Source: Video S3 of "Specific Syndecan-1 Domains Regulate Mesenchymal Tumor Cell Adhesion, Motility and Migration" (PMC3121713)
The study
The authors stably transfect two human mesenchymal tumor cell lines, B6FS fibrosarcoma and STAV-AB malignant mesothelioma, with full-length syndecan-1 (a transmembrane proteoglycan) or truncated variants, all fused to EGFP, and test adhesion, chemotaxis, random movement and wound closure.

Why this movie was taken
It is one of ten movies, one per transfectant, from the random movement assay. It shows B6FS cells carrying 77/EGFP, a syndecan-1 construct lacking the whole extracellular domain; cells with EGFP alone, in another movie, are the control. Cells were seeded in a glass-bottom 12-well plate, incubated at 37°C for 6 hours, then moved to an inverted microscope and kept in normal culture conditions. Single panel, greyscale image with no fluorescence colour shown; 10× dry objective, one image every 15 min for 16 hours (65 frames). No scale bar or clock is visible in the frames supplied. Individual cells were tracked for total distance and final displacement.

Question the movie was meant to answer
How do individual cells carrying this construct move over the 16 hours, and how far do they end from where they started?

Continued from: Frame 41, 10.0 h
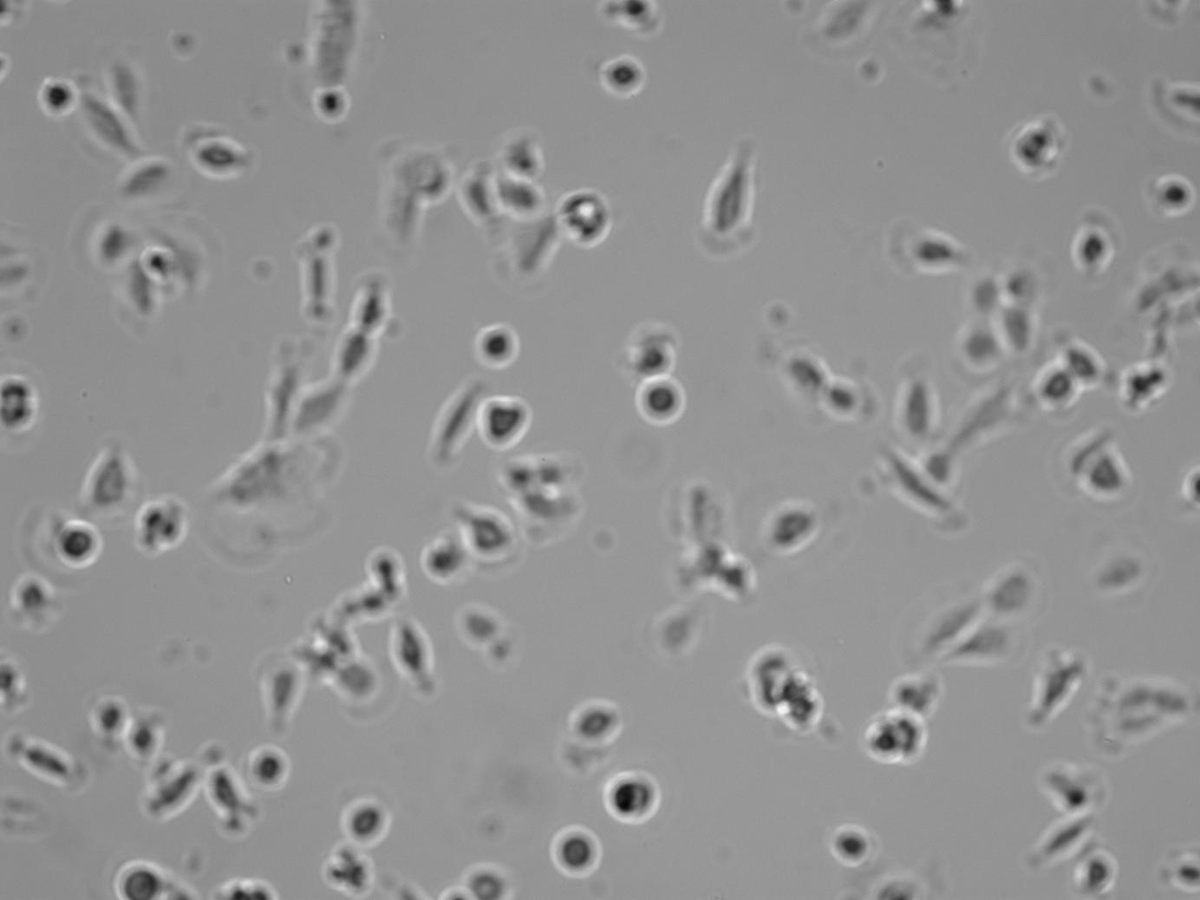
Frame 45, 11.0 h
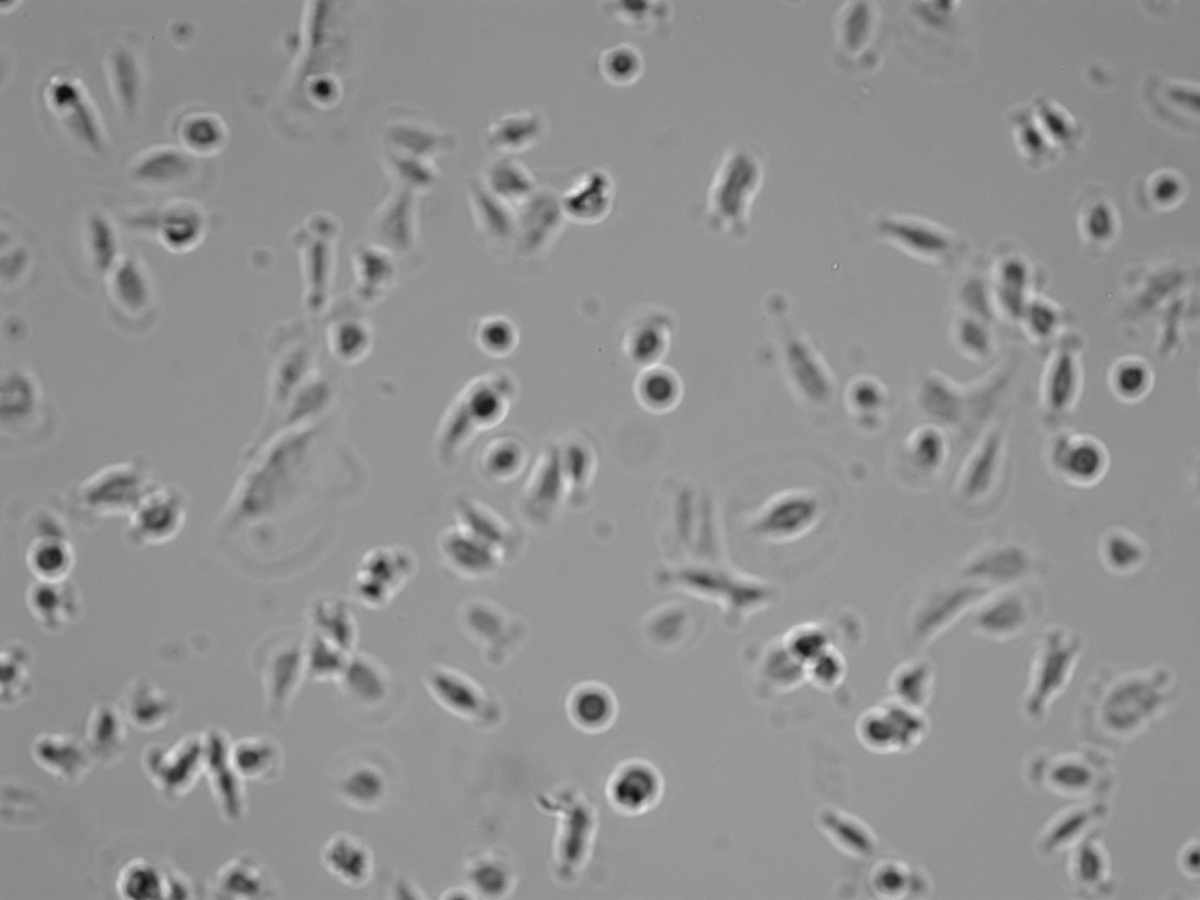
Cells are regaining polarity after rounding or blebbing, mostly without going far. The sphere at lower centre becomes two touching bodies by 10.2 h, consistent with furrowing within one interval, then a ragged, elongated outline by 11.0 h, probably daughters gripping and spreading together. The two-bodied cell at the left edge flattens into one faint outline; respreading daughters or failed cytokinesis both fit. The blebbed pair at upper right, formed from a single sphere by 6.5 h, resolves into two parallel, elongated bodies at 11.0 h. It gives strong evidence of a completed division, with daughters that blebbed for hours before regaining grip.

Contacts are also loosening: from the three-cell cluster near the centre, one round cell separates by 10.8 h while the others stretch side by side. The lobed mass below centre draws out into a long spindle, probably through new adhesions and actin protrusion.

Left of it, a spindle shortens by 10.2 h and lengthens along a new axis by 10.8 h, shifting about a body length. Another cell instead grows a tail by 10.5 h, withdraws it and is spherical by 11.0 h, perhaps entering mitosis.

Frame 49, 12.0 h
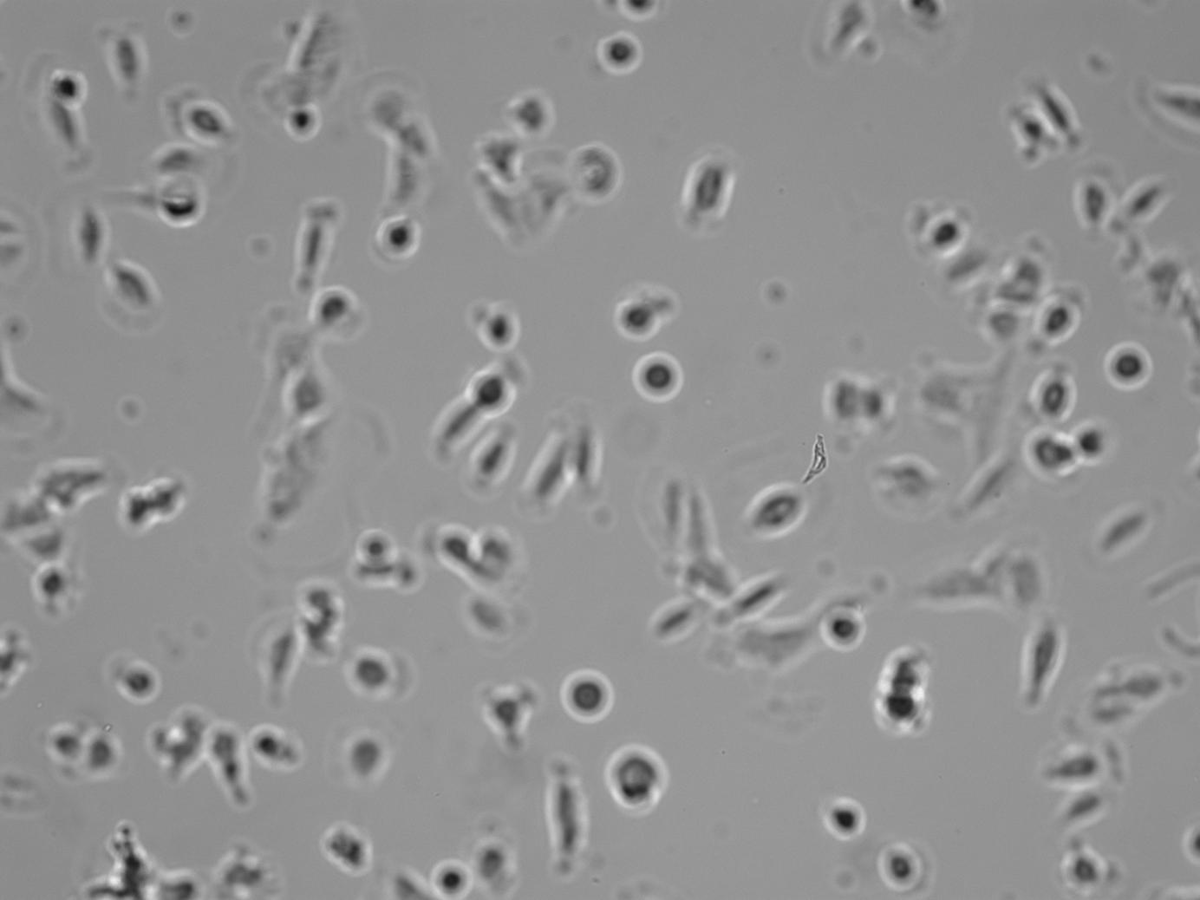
Loosely held cells are changing partners while gripped cells spread and reorient. Below and right of centre, two round cells sit on a flat cell at 11.0 h; one leaves by 11.5 h and joins the neighbouring cluster by 11.8 h, showing no protrusion, so drift or rolling again seems likelier than crawling. The flat cell beneath meanwhile stretches into a long sheet with a thin arm, probably by actin-driven spreading.

Right of centre, a spindle drops its tail by 11.2 h, shortens and moves against a round neighbour, forming a tight pair by 11.8 h. This pair arose by contact, so a touching, equal pair alone is weaker evidence of mitosis than my earlier notes implied. Below centre, the two-armed body resolves into two spindles without rounding, probably overlapping cells separating.

The upper-left chain stretches through 11.5 h, then yields, its lower cell rounding by 12.0 h. At right, a round cell becomes two-bodied by 11.5 h and its halves part, suggesting division.

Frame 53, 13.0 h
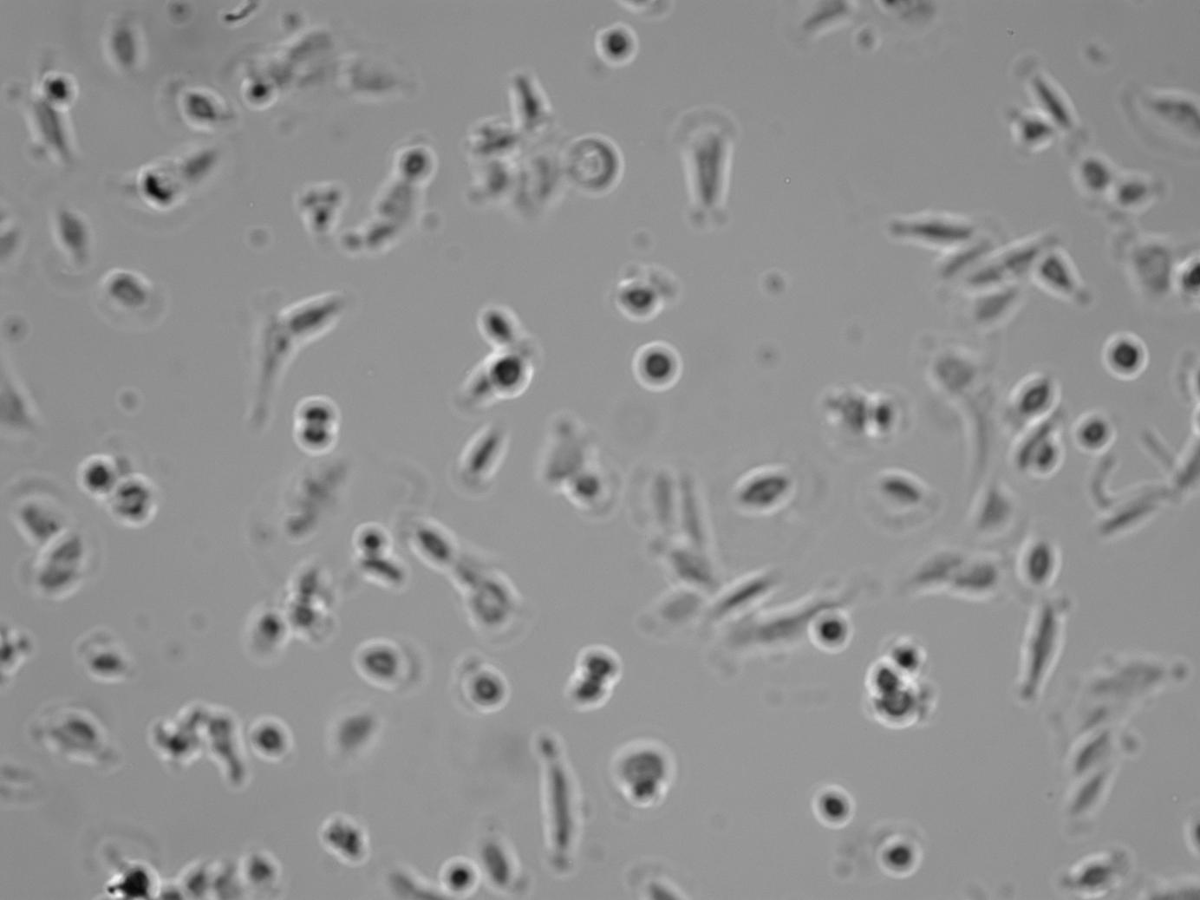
Left of centre, one cell now provides the strong evidence for division that a touching pair alone cannot. It pulls its flat body into an oval with tapered ends by 12.2 h, is a smooth sphere at 12.5 and 12.8 h, and shows two equal halves at 13.0 h, so cleavage is much likelier than chance contact. The isolated sphere at lower centre holds its shape through 12.8 h and is also two-bodied at 13.0 h.

Elsewhere cells rebuild polarity. In the right-hand cluster, a round cell at the edge stretches into a spindle by 12.8 h and its lumpy neighbours resolve into elongated cells, probably as blebbing yields to adhesion. Above centre, an oval cell spreads a broad end and narrows the other by 12.5 h, probably an actin-rich front and contractile rear, yet it hardly moves.

Grip also proves brief: a lobed cell near lower centre becomes a spindle by 12.5 h, then rounds by 13.0 h, gaining little displacement.

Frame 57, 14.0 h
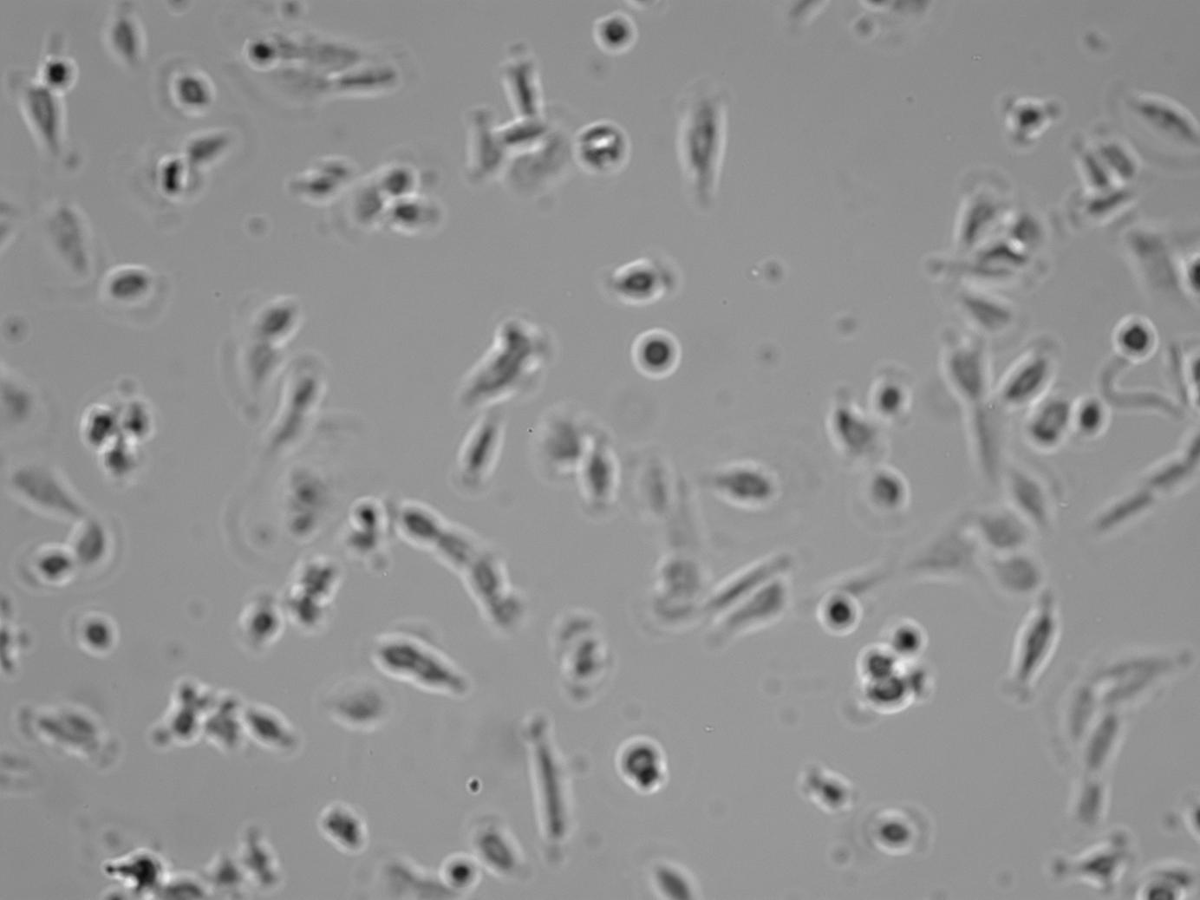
The cell left of centre that gave the strongest rounding-to-cleavage sequence now respreads: its halves bleb at 13.2 h, lengthen along their shared axis by 13.5 h and form one long spindle with a tail by 14.0 h. Its cortex has probably calmed as adhesions returned, but aligned daughters and regressed cytokinesis remain indistinguishable. The lower-centre pair likewise becomes one lumpy outline.

Contact can give the same appearance. Left of lower centre, a round cell crosses to its neighbour between 13.5 and 13.8 h, and by 14.0 h the two share one elongated outline. A shared outline is therefore weaker evidence for failed cytokinesis than I suggested. With no obvious protrusion during the step, rolling or contraction along a thin attachment is possible.

Right of centre, the blebbed pair that met by contact separates again into a round and an elongated cell. Above it, a spindle shortens into its cluster, probably by rear release. At the right edge, a long-standing sphere is two-lobed at 13.8 h and single at 14.0 h. Near the top, a pale sphere compacts by 13.5 h and shows a bright midline at 14.0 h. It has stayed round since 6.0 h and shown such clefts before without dividing, so vacuolation or slow death fits better than cleavage.

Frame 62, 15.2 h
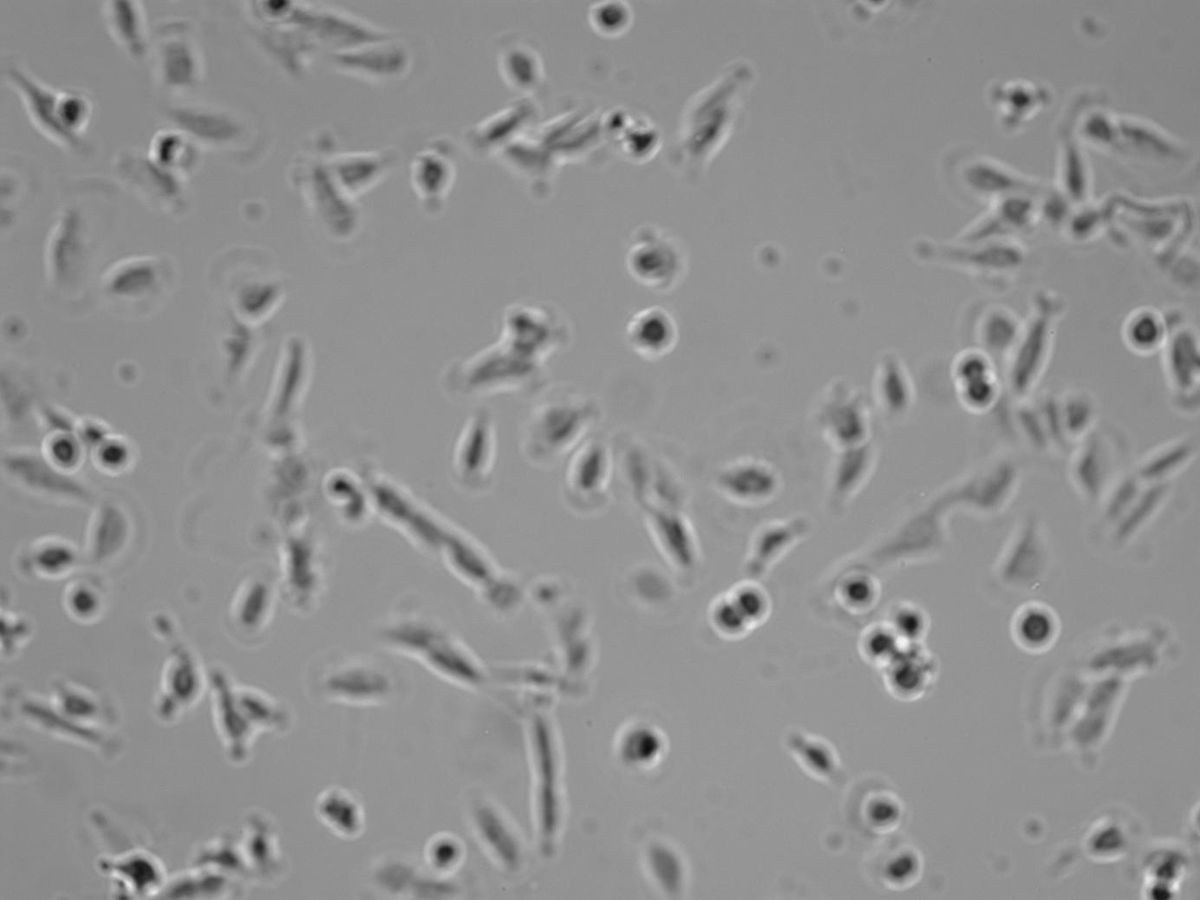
Two adherent cells now round and become pairs close to where they stood, which makes division the best reading, though more firmly for one than the other. Right of centre, a flat cell with a long tail draws its body into an oval by 14.2 h, is a smooth sphere from 14.5 through 15.0 h and has two equal halves at 15.2 h. That repeats the roughly 45-minute hold seen earlier. Below centre, one of two parallel spindles, still touching a flat neighbour's long arm at 14.8 h, is a free refractile oval by 15.0 h and a pair at 15.2 h. Its rounded stage is shorter than in the others, so contraction into two lobes is also possible; either way, losing adhesions probably severs its contact. A spindle to the right is a sphere from 14.8 h, still undivided.

Other cells round without completing division. The right-edge sphere is two-bodied at 14.8 and 15.0 h but single at 15.2 h, and the sphere near the top stays lobed without daughters.

Elsewhere protrusion outpaces travel: at lower left of centre, an elongated cell extends a thin process that meets the tall spindle by 14.8 h, while its body hardly advances. The lobed mass at lower left resolves into elongated cells.

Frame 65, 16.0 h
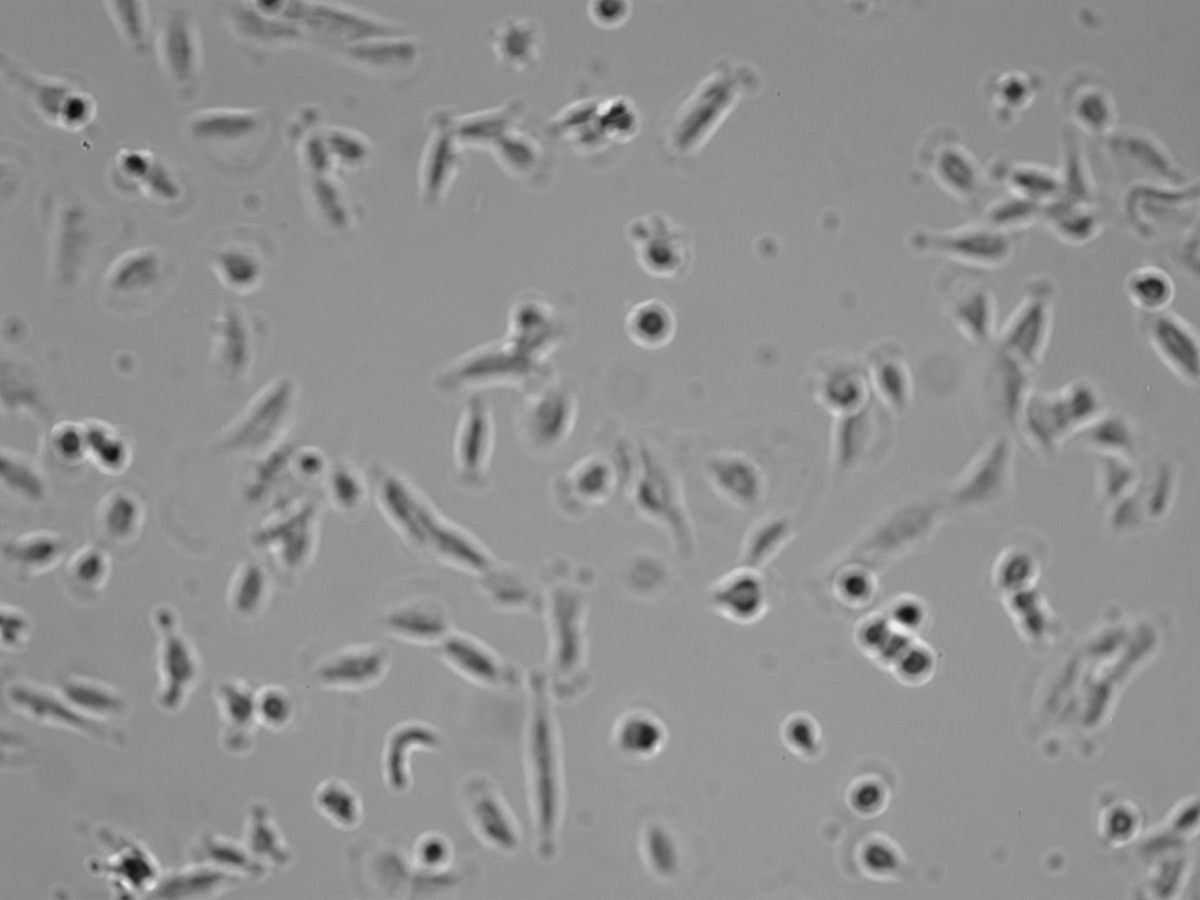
Cells leaving the rounded state are regaining adhesion, and the film ends with much remodelling and little clear travel. The sphere I left undivided at right becomes two bodies by 15.5 h, supporting mitosis, and these lengthen by 16.0 h as their flat neighbour rounds against them. Right of centre, the new pair draws into one outline by 15.5 h, is a single compact oval at 15.8 h and flattens into a faint sheet between its neighbours by 16.0 h. Spreading is fast, and because no second body remains visible, a regressed furrow is a real possibility. The pair below centre also draws into one body. At the right edge, the sphere looks two-bodied again at 15.8 h and single at 16.0 h; its repeated switching fits shape change, or a loosely held pair turning, better than completed division.

At upper centre, a round cell becomes a spindle and joins the chain by 15.8 h, which then breaks farther along, probably under contraction. A crescent-shaped body appears on open substrate by 16.0 h, too abruptly for crawling.

Whether this construct changes net displacement still needs drift-corrected tracks and the EGFP control.

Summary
These fibrosarcoma cells move by coupling actin-driven protrusion and new adhesion to contraction and rear release; here those steps often run without producing travel. At 0.0 h most cells are compact and weakly spread. Through about 4 h they round up, spread or lengthen almost in place. Short translocations then appear: a body drawn into its lamella (4.2–5.0 h), a crawler with a thinning tail (6.2 h), and a contractile step of about half a spindle's length (9.2–9.8 h). Division repeatedly interrupts polarity. Some adherent cells become spheres, hold for roughly 45 minutes, then cleave (6.5–7.2 h and 14.5–15.2 h). One pair of daughters separates by over a cell length by 8.2 h, and another, cleaved by 6.5 h, respreads as two parallel spindles at 11.0 h. Rounding alone is weaker evidence of mitosis, because interphase cells losing adhesion round up by a similar contractile route (PMC10165398). One cell near the centre stays spherical from 0.0 to 14.0 h and another near the top from 6.0 h, and neither visibly divides. Blebbing comes and goes, and contacts form and break under probable contraction. By 11.0 and 16.0 h far more cells are elongated and many lie in chains or clusters, so adhesion and polarity increased more evidently than dispersal did.

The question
The movie answers partly. The gripped cells I could follow mostly reshape, reorient or take intermittent steps of up to about a body length (5.0, 6.2, 9.8 and 10.8 h), and I saw no sustained, directed crawling. The whole field, including debris on the dish, slides steadily by about five round-cell diameters over 16 h, more than most cells move themselves, so raw paths would mislead. After removing that slide, about thirty cells linked for at least 10 h ended mostly one to two and a half round-cell diameters from their start, with a median near two. This is rough: it favours slow cells, some identities may have switched, and 15-minute gaps and divisions add doubt. Round cells that jump without protrusions (0.2, 1.2, 5.2 and 11.8 h) are probably drifting or rolling and could inflate both measures, while cells that never spread would lower them. The movie cannot show whether losing the ectodomain alters motility; that needs drift-corrected tracks beside the EGFP and full-length transfectants.

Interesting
1. Polarity is poorly coupled to travel. Spindles and broad lamellae form while bodies hardly advance (7.2, 13.0 h), perhaps because rear release or traction is limiting. The pattern is moderately certain; the cause is a guess. Traction force microscopy with paxillin imaging, compared across constructs, would test it.

2. Several cells that show two equal halves return to one outline. In the clearest, left of centre, an isolated sphere has two halves at 2.0 h, one outline by 3.0 h and is a single spindle from 3.2 h; others do so at 9.2–9.8 h and 15.2–15.8 h. Furrow regression could make binucleate cells, but daughters respreading together fit too, and the pair at upper right looks single at 7.0 h before proving to be two, so confidence is low to moderate. The right-edge sphere switches repeatedly (13.8–16.0 h) and may only be changing shape. Histone and membrane markers at 1–2 minute intervals would separate these, as would counting binucleate cells in all transfectants.

3. Many cells bleb, smooth over and bleb again (5.8–7.2 h), and some later elongate (11.0 h). Reversibility in some cells is fairly certain; it could reflect weak membrane–cortex attachment or mitotic exit. Imaging ezrin and myosin with a caspase reporter, and inhibiting ROCK, would distinguish cortical instability from early death.

